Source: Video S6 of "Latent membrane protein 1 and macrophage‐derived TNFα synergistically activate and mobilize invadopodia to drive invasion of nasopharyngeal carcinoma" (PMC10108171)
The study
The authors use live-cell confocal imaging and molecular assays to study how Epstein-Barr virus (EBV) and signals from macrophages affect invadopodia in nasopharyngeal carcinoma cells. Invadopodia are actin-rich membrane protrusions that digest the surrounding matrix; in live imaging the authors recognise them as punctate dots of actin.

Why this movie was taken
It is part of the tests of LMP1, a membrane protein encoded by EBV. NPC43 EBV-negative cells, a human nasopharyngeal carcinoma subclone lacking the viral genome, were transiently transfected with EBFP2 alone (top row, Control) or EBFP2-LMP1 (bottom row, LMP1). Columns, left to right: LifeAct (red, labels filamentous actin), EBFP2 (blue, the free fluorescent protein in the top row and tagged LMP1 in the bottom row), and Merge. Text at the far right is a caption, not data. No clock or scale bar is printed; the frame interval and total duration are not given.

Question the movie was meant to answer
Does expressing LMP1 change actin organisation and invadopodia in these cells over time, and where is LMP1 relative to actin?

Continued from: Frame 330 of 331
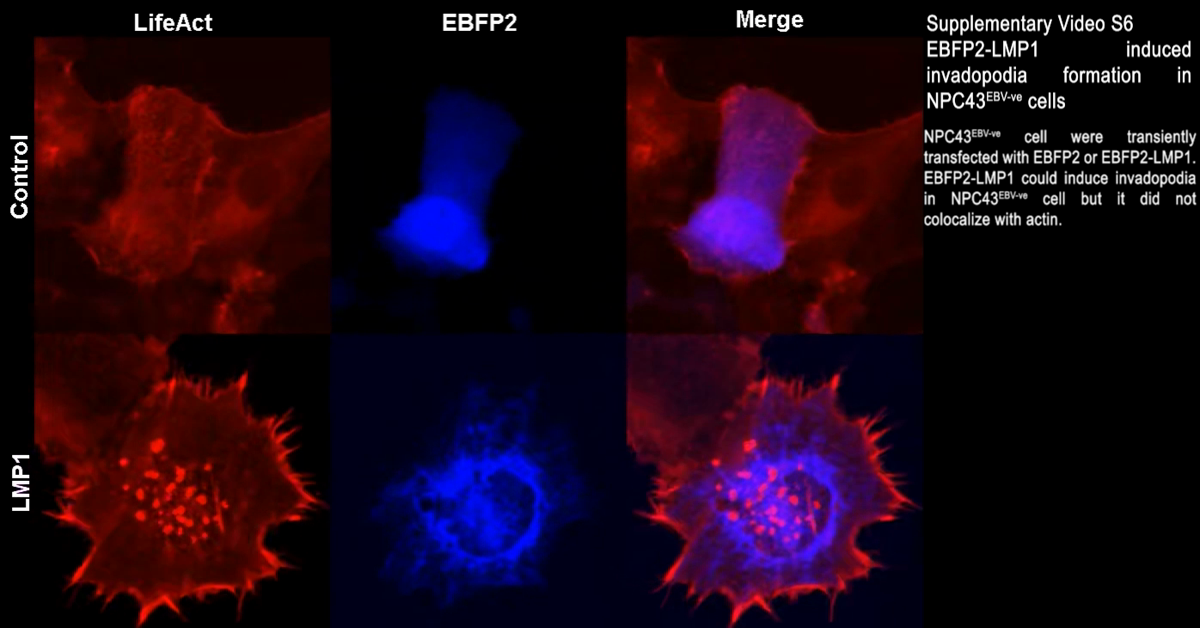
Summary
Both cells continually remodel their edges, probably through branched actin assembly pushing membrane outward and myosin tension pulling it back between adhesions, but only the LMP1 cell maintains a central cluster of invadopodium-like actin cores. No clock is given and many video frames repeat, so the 331 frames hold only about 160 distinct images; times here are frame numbers. The LMP1 cell starts with well over a dozen cores, keeps a similar number for most of the movie, and gains more after about frame 276, reaching its highest count at 330. Individual cores barely move. The cluster instead shifts by turnover: it adds cores on one side (97–116), loses them on the other (116–187), and later spreads back (276–330). Around it, the margin passes through inward-bowed arcs (82), ruffling lobes (137), cable loss (208) and a spiky, rounder outline (330). LMP1 membranes go from a reticulum to a compact gapped mass, then to a curved rim (from about 187), perhaps the nuclear border. The control cell becomes hourglass-shaped (about 105), fan-shaped (137), extends and releases a process (187–238) and elongates (330), yet never forms a comparable cluster.

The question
The movie answers this partly. Actin organisation differs throughout: one detector finds 10–25 central puncta in every frame of the LMP1 cell, but on average fewer than one in the control, which has a cortex, fine fibres and sparse specks. It does not show LMP1 inducing the cores, because they exist at frame 1 and there is one cell per condition; the caption's claim of induction needs the authors' other data. Matrix digestion is not measured, so the puncta are invadopodia by appearance only. Location is clearer: LMP1 is weaker inside the cores than immediately around them in every frame, so it surrounds or overlies them without entering them. Signalling at a distance is plausible. In other nasopharyngeal carcinoma cells, perinuclear LMP1 binds the exchange factor FGD4 and activates Cdc42 (PMC3349753), and in the authors' Video S7 a cell expressing active Cdc42 carries similar central puncta. This movie does not test that route.

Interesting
First, LMP1 is consistently depleted at the cores. Actin cores could displace LMP1-bearing membranes or hold them above the focal plane, although some gaps hold no core. Confidence is high for the depletion, low for its cause. Three-dimensional super-resolution imaging with Golgi, endosome and nuclear markers, before and after Arp2/3 inhibition, would test this.

Second, the cluster follows the LMP1 compartment with a delay. Between frames 93 and 187 its centre moves sideways by about a ninth of the cell's width, in the direction LMP1 had moved, while cores present throughout move about 1%. Displacements of the two correlate best with the cluster lagging by roughly 5–10 distinct images (r about 0.6, beyond every time-shifted comparison). Either LMP1 signalling or a nuclear or Golgi cue that carries both could bias where cores assemble. New cores do not appear in locally denser LMP1, which argues against simple local seeding. Confidence is moderate for the following, low for the cause. Displacing the Golgi or nucleus, or recruiting LMP1 elsewhere by light, while tracking Tks5 and cortactin, would separate these.

Third, transient straight actin fibres appear beside the cores (about 97, 177–190, 280–330), sometimes near sites where cores then assemble, and fade while cores persist. In dendritic-cell podosomes, myosin IIA crosslinks filaments between cores (PMC6858452); these could be similar links or nearby stress fibres. Confidence is moderate for the fibres, low for this role. Myosin II imaging, laser cutting and blebbistatin treatment, with z-stacks to exclude focus changes, would test it.

